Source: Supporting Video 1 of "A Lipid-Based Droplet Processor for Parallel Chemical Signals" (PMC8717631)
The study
The authors build cell-free, tissue-like structures from water droplets in lipid-containing oil. Where two lipid-coated droplets touch, a lipid bilayer can form between them. They test how alpha-hemolysin (αHL), a bacterial protein that can form nanopores in bilayers, affects the passage of small molecules between droplets.

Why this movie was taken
It examines one pair of droplets in oil, before more complex structures are built in water. One droplet (signal release compartment) is loaded with 2-NBDG, a small fluorescent glucose analogue; the other (signal transmission compartment) contains αHL. Each is 410 µm in diameter. No living cells are present. Frames are composites of bright-field and epifluorescence, with 2-NBDG fluorescence mapped onto a spectrum colour scale, so the colours represent intensity, not different dyes; the scale itself is given in a supporting figure not available here. A title card comes first; a clock in minutes is printed on the last frame (20.0 min). Scale bar 300 µm.

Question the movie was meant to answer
How is 2-NBDG fluorescence distributed between the two droplets over time, and how does the contact between them change?

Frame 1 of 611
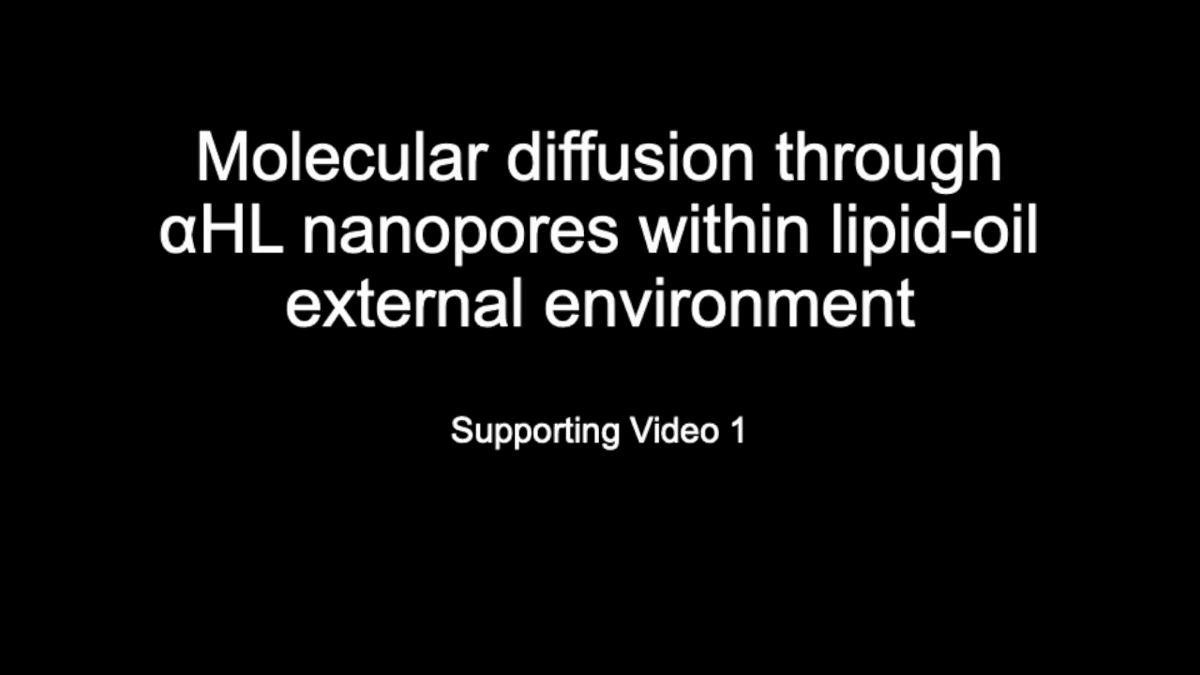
The system is a minimal, cell-free model of two communicating cells: a pair of water droplets in oil, each coated by a lipid monolayer. Where the droplets touch, the two monolayers can press together as oil drains from between them, forming a bilayer much like a cell membrane. A bilayer normally holds back polar solutes such as 2-NBDG, the glucose analogue loaded in the release droplet. The transmission droplet carries αHL, which in other work is known to assemble from soluble monomers into heptameric pores about 1.4 nm wide at their narrowest, wide enough in principle for a molecule of roughly 340 Da. Because these pores span a bilayer, the contact should be the only place where they can link the droplets, and any flow would be passive, down the concentration gradient.

The experiment asks whether 2-NBDG fluorescence appears in the αHL droplet while the contact develops. Gain there could also come from leakage through the lipid or oil, or from droplet fusion, so this pair alone cannot prove passage through pores.

The present frame is only a title card; its wording, "diffusion through αHL nanopores", is the authors' interpretation. The droplets, their contact and the starting dye distribution are not yet visible.

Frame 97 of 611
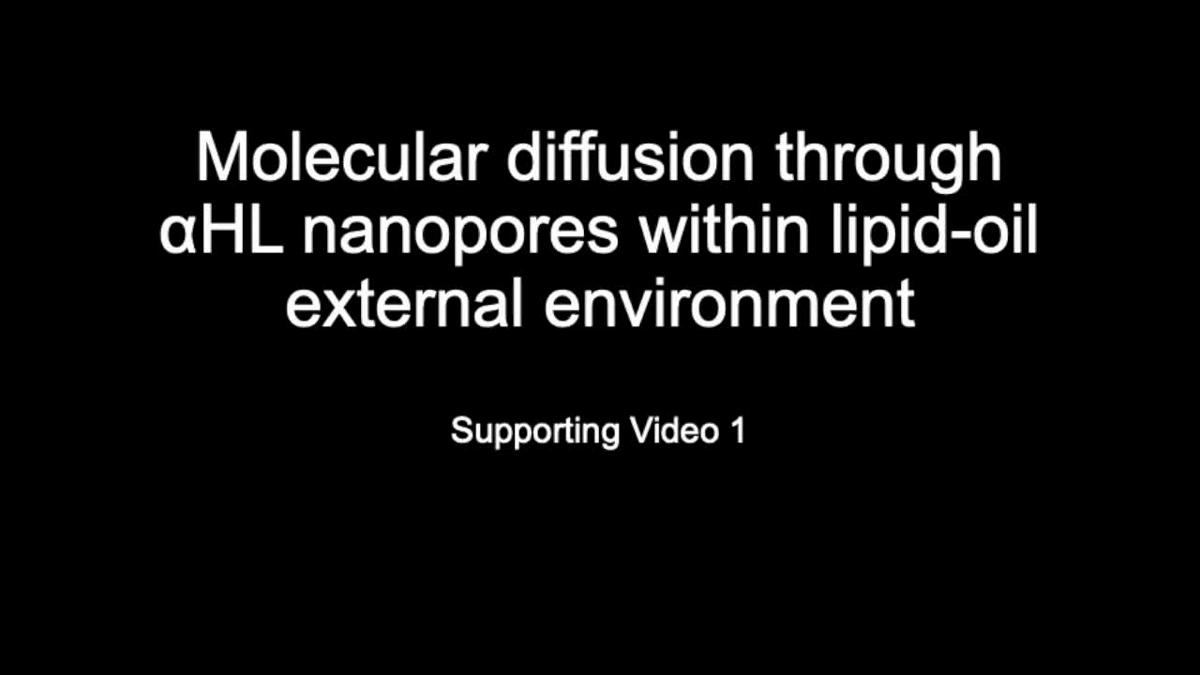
The droplet pair has not yet come into view: the movie still holds on its title card, so this interval says nothing about bilayer formation, αHL assembly or 2-NBDG movement. These 96 frames are presentation time rather than experimental time, and they should not be counted as a lag before dye transfer.

The starting state therefore remains unknown. When the droplets appear, the first things to establish are whether 2-NBDG is still confined to the release droplet, and whether the two droplets already share a flattened contact or merely touch. If the αHL droplet already fluoresces then, some transfer may have preceded the recording, and the later rise would underestimate the total.

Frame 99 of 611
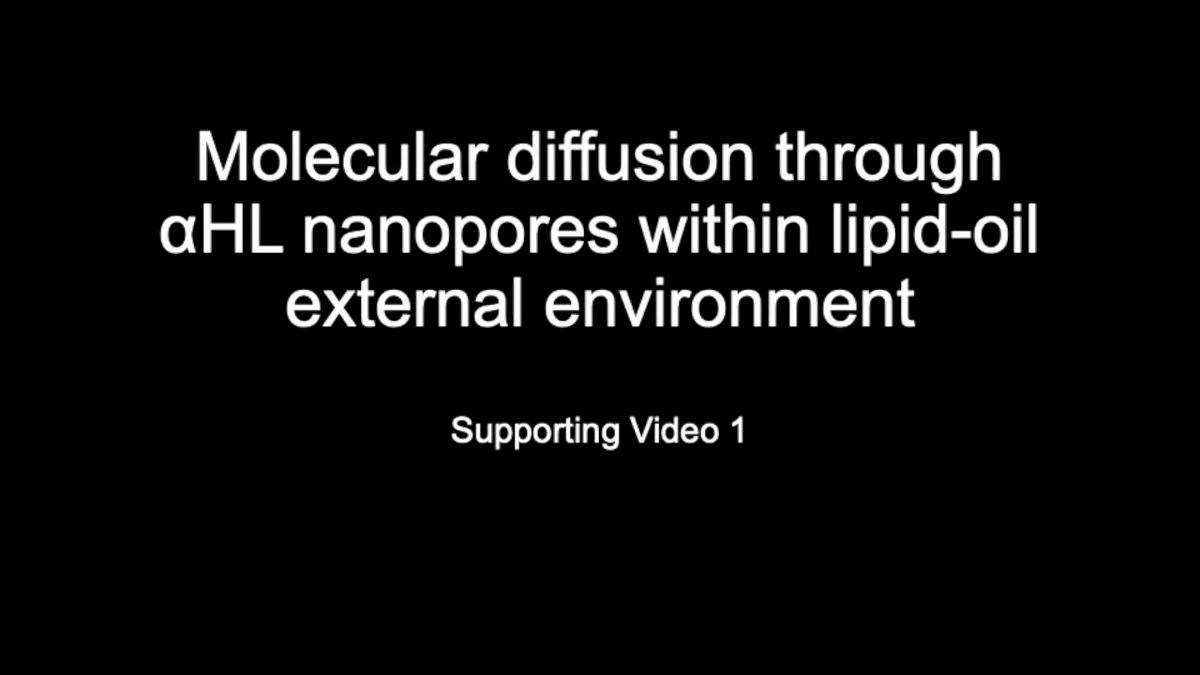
The droplet pair is still out of view behind the title card, so these two frames carry no information about the lipid contact, αHL pores or 2-NBDG, and the starting dye distribution remains unknown.

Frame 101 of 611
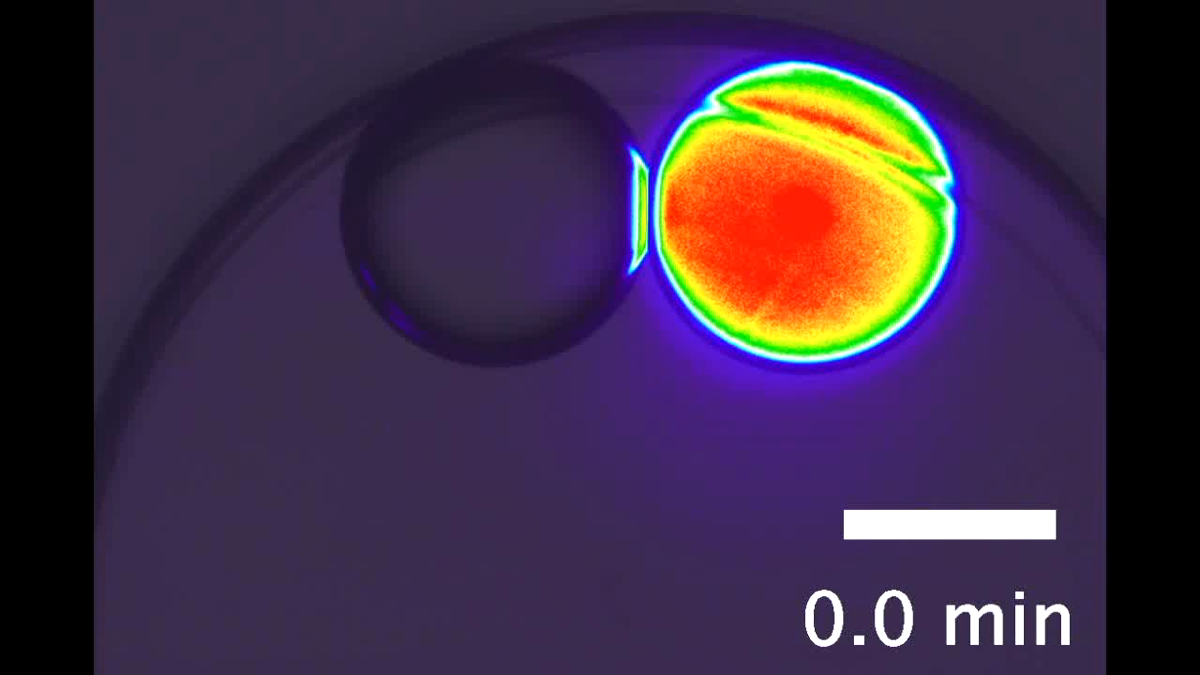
The pair begins strongly out of equilibrium, with 2-NBDG held almost entirely in the release droplet. The interior of the αHL droplet is near background at 0.0 min, so a steep concentration difference is in place to drive diffusion and little transfer seems to have preceded the recording. The release droplet's brighter middle probably reflects its greater depth in widefield rather than uneven dye.

The two droplets lie side by side with nearly round outlines and no broad flattened contact. Their lipid monolayers are probably still separated by oil, or joined over only a small patch, leaving little area where αHL could bridge them. A bilayer is too thin to resolve here, so its absence cannot be shown.

The narrow bright strip on the αHL droplet's facing edge is more likely release-droplet light bent at the curved water–oil surface than early dye entry, because it is sharply bounded and does not grade into the interior.

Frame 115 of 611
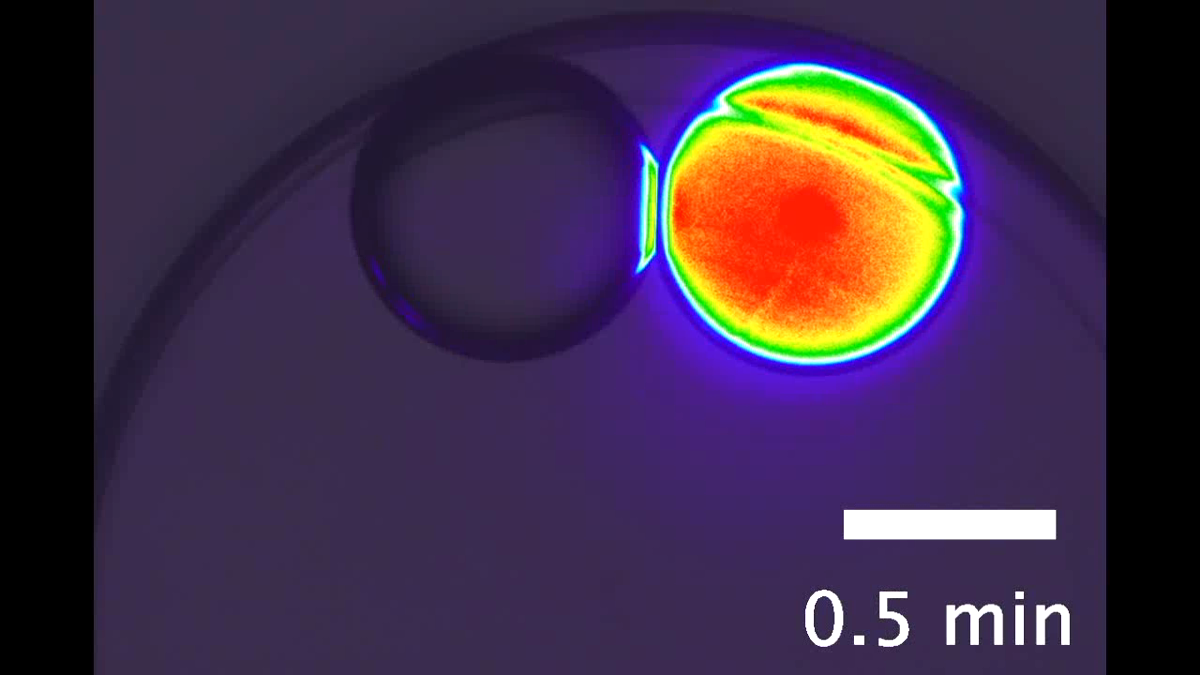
The first trace of 2-NBDG is probably already crossing into the αHL droplet after half a minute. Its facing side gains a faint glow that fades inward to background by the centre and is slightly above its level at 0.0 min, while the oil at a similar distance on the release droplet's other sides hardly changes. A small molecule typically diffuses more than 100 µm through water in 30 s, so a shallow gradient over this distance is what early entry should look like. The amount is tiny, so only a few pores have formed, or little bilayer exists for them to span.

The droplets shift slightly as a pair, keeping nearly the same spacing and rounded outlines. Slow oil flow could carry them together, or they may already adhere weakly; their shared motion cannot tell these apart. The contact has not visibly flattened, so the oil film between the monolayers has probably not drained over a wide area.

The bright strip travels with the αHL droplet's edge without widening and stays sharply bounded, unlike the diffuse glow beyond it. This strengthens the reading of the strip as refracted light.

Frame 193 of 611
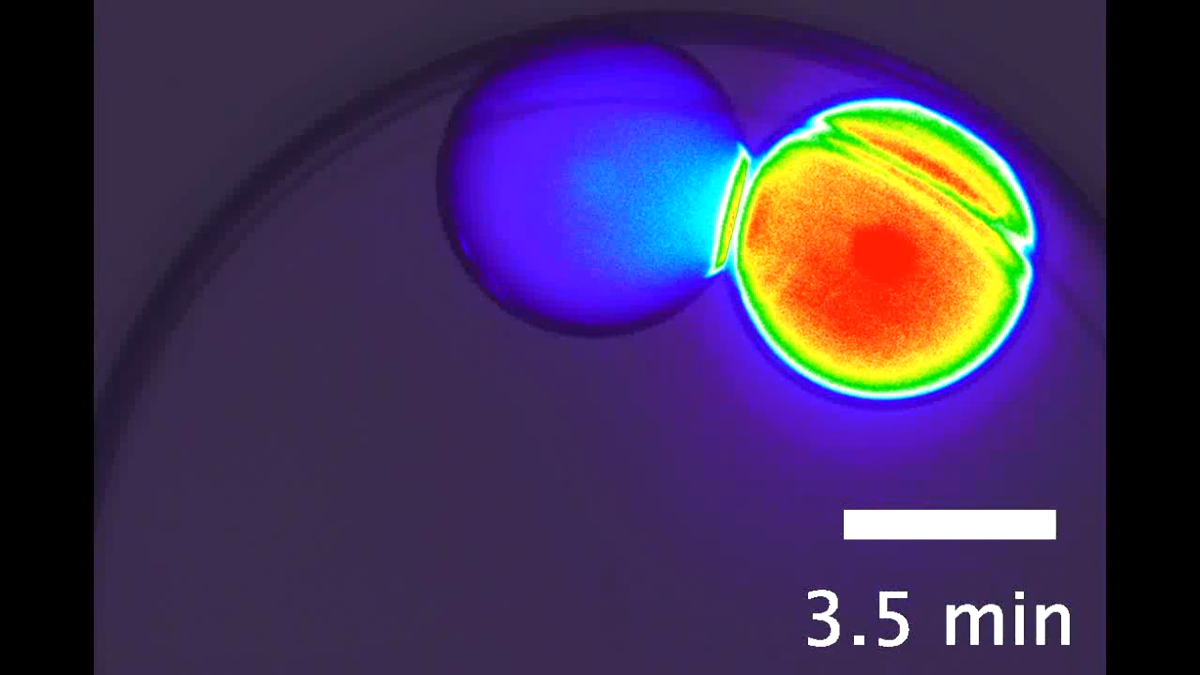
2-NBDG is now clearly entering the αHL droplet through the contact. The faint glow on its facing side strengthens by 1.0 to 1.5 min and reaches the far side by about 2.5 min, and a plume then stands brightest beside the release droplet. The gain in each half minute grows over about the first two minutes, which points to rising permeability. Diffusion alone should even out dye over 410 µm in a few minutes, so a lasting gradient means supply is keeping pace with spread.

The contact is developing at the same time. The dark seam between the droplets narrows from about 20 to 10 µm and their centres move roughly 10 µm closer as the pair turns by about 10°, as expected if the monolayers adhere and zip together. The rising permeability therefore fits a growing bilayer, αHL assembling and inserting pores, or both.

The release droplet dims slightly on the side facing the contact but not on its opposite side, as local loss of dye would produce. Separate outlines and gradual filling argue against fusion, and entry from one side argues against general leakage through the oil. Leakage across the contact itself remains possible without an αHL-free pair.

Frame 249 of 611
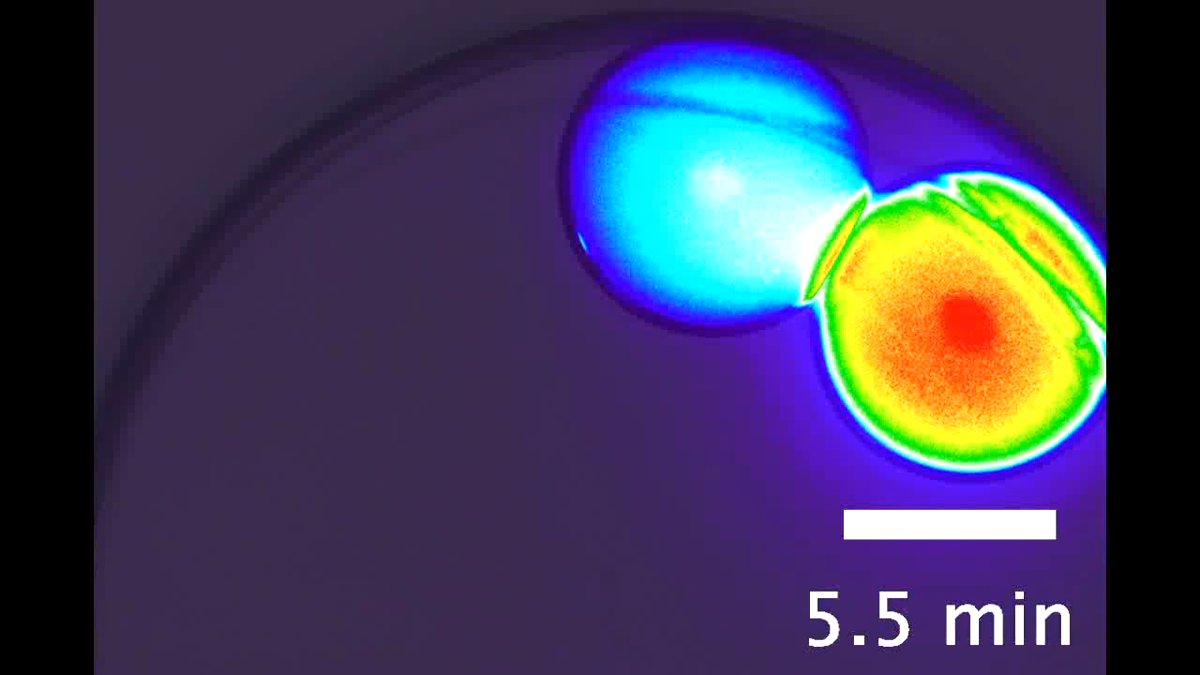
The droplets pull together into a joined pair while 2-NBDG continues to cross. Their centres move about 15 to 20 µm closer, the dark seam between them closes by about 5.0 to 5.5 min, and the two outlines now meet at a flattened contact with a waist. Zipping of the monolayers into a wider bilayer would do this, and it gives αHL more area to span, so part of the continuing influx may come from the growing contact. The pair rotates together by a further 15 to 20°, as adhering droplets would.

The αHL droplet brightens throughout, with its strongest signal still beside the contact. The plume has become a broader gradient as diffusion carries dye inward, and an intensity drop persists across the contact. The new bright spot at the αHL droplet's centre is probably an optical or depth effect, like that in the release droplet.

The release droplet's brightest zone shrinks to a small core. Transfer predicts a loss, but the droplet now dims on all sides as the pair drifts toward the edge of the view, so uneven illumination or bleaching may account for much of it. Leakage across the contact remains possible beside αHL pores.

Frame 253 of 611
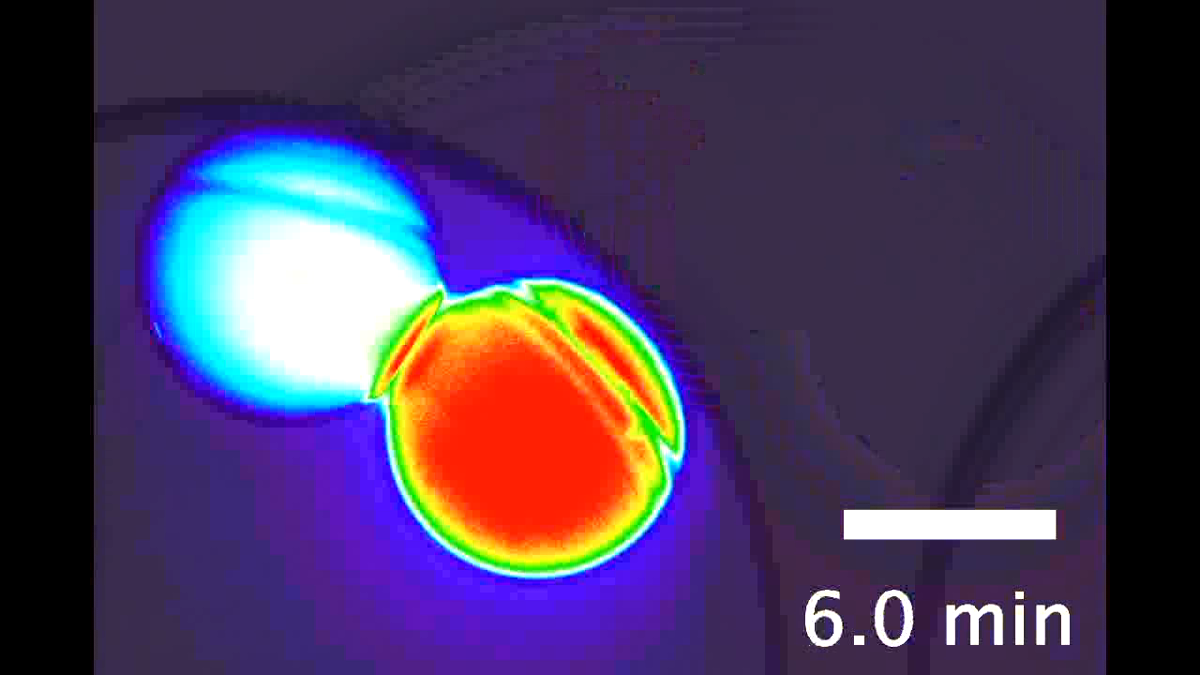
The αHL droplet keeps gaining 2-NBDG across the contact. Its brightest zone now spreads from the interface well past its centre, still fading toward the far side, so supply through the contact continues to outpace even mixing.

The release droplet also brightens sharply, but it has no dye source. The pair and the surrounding chamber wall shifted together, so the field was probably recentred, placing this droplet under stronger illumination; its overall dimming just before the shift is therefore poor evidence of dye loss. The αHL droplet moved away from the field centre yet brightened by about as much as in earlier half-minute steps, which favours real influx, although glow from its neighbour may contribute.

The strip at the contact brightens with the release droplet, supporting refracted light. The spacing of the droplets barely changes within this half minute, so continued entry needs no new expansion of the bilayer here; existing αHL pores could sustain it, though leakage across the contact remains possible.

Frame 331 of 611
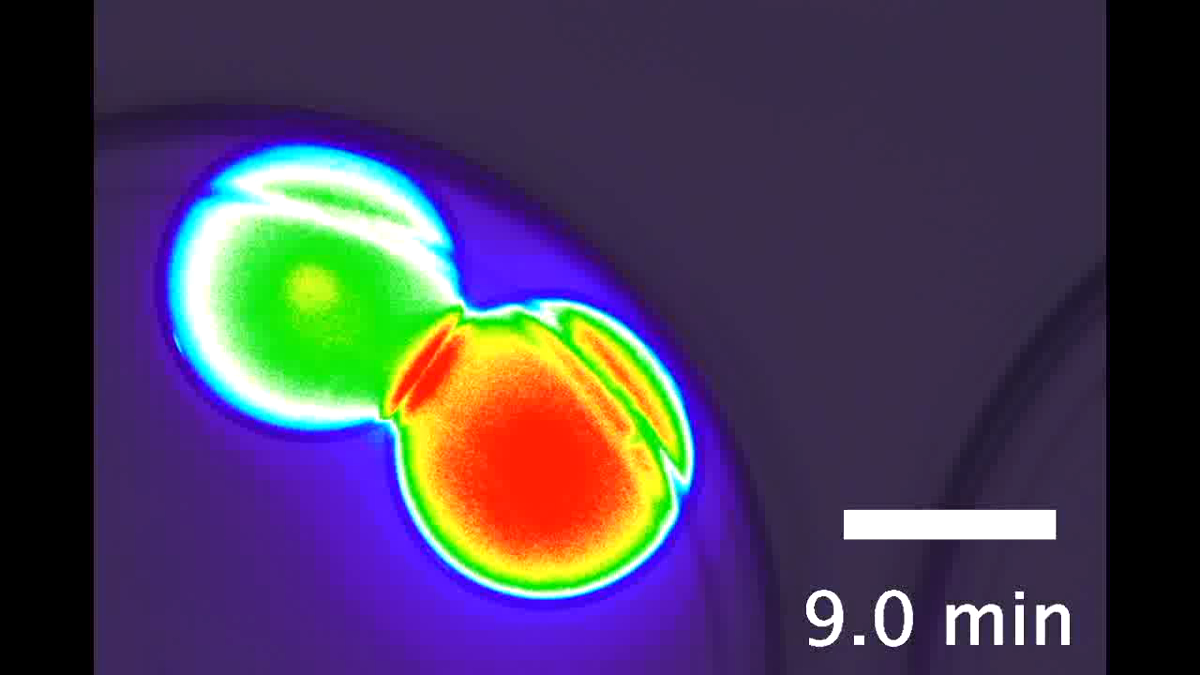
2-NBDG keeps moving down its gradient, and the two droplets are drawing closer in concentration. The αHL droplet brightens at every half-minute step, while the most intense zone of the release droplet shrinks. The chamber wall nearly stops moving partway through, and it then stays still as this paired gain and loss continues, so transfer explains it better than a change in illumination, though bleaching may add to the loss.

Both droplets carry a gradient along the line joining them. The αHL droplet is brighter on the contact side, and the release droplet fades first on its contact side, as expected if dye drains from one water volume and spreads into the other. Diffusion inside the droplets, as well as passage across the interface, therefore still shapes the flow. An intensity step and separate outlines remain, arguing against fusion.

The contact lengthens slightly as the centres creep closer by several micrometres, so a slowly growing bilayer with αHL pores could carry this flow, with leakage still untested. The strip at the contact brightens while the release droplet dims, and a matching bright lobe now faces it across a fine line in the release droplet. My reading of the strip as refracted release-droplet light is therefore incomplete; light from both droplets is probably bent at their facing edges.

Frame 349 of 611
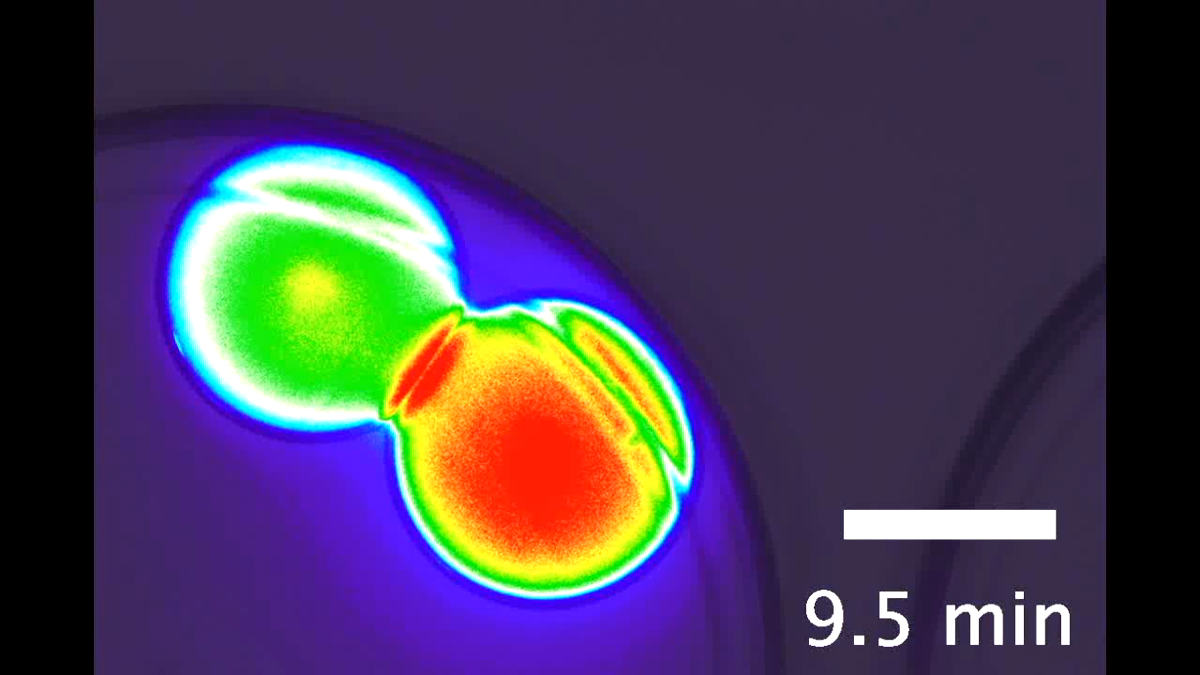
2-NBDG continues to pass down its gradient through an interface that changes little in this half minute. The αHL droplet brightens modestly, most clearly from its centre toward the contact, while the release droplet's most intense core shrinks a little. The pair and chamber wall stay almost still, so shifting illumination is an unlikely cause. Bleaching could add to the loss but could not produce the gain.

The brightening toward the contact suggests that a shallow gradient remains inside the αHL droplet, so mixing has not fully caught up with supply. The contact keeps its angle, and any lengthening is too small to see over one step, so flow here probably runs through a roughly constant area, by way of αHL pores or leakage. That does not show that adhesion has finished. Neither droplet visibly swells or shrinks, giving no sign of large net water movement accompanying the dye.

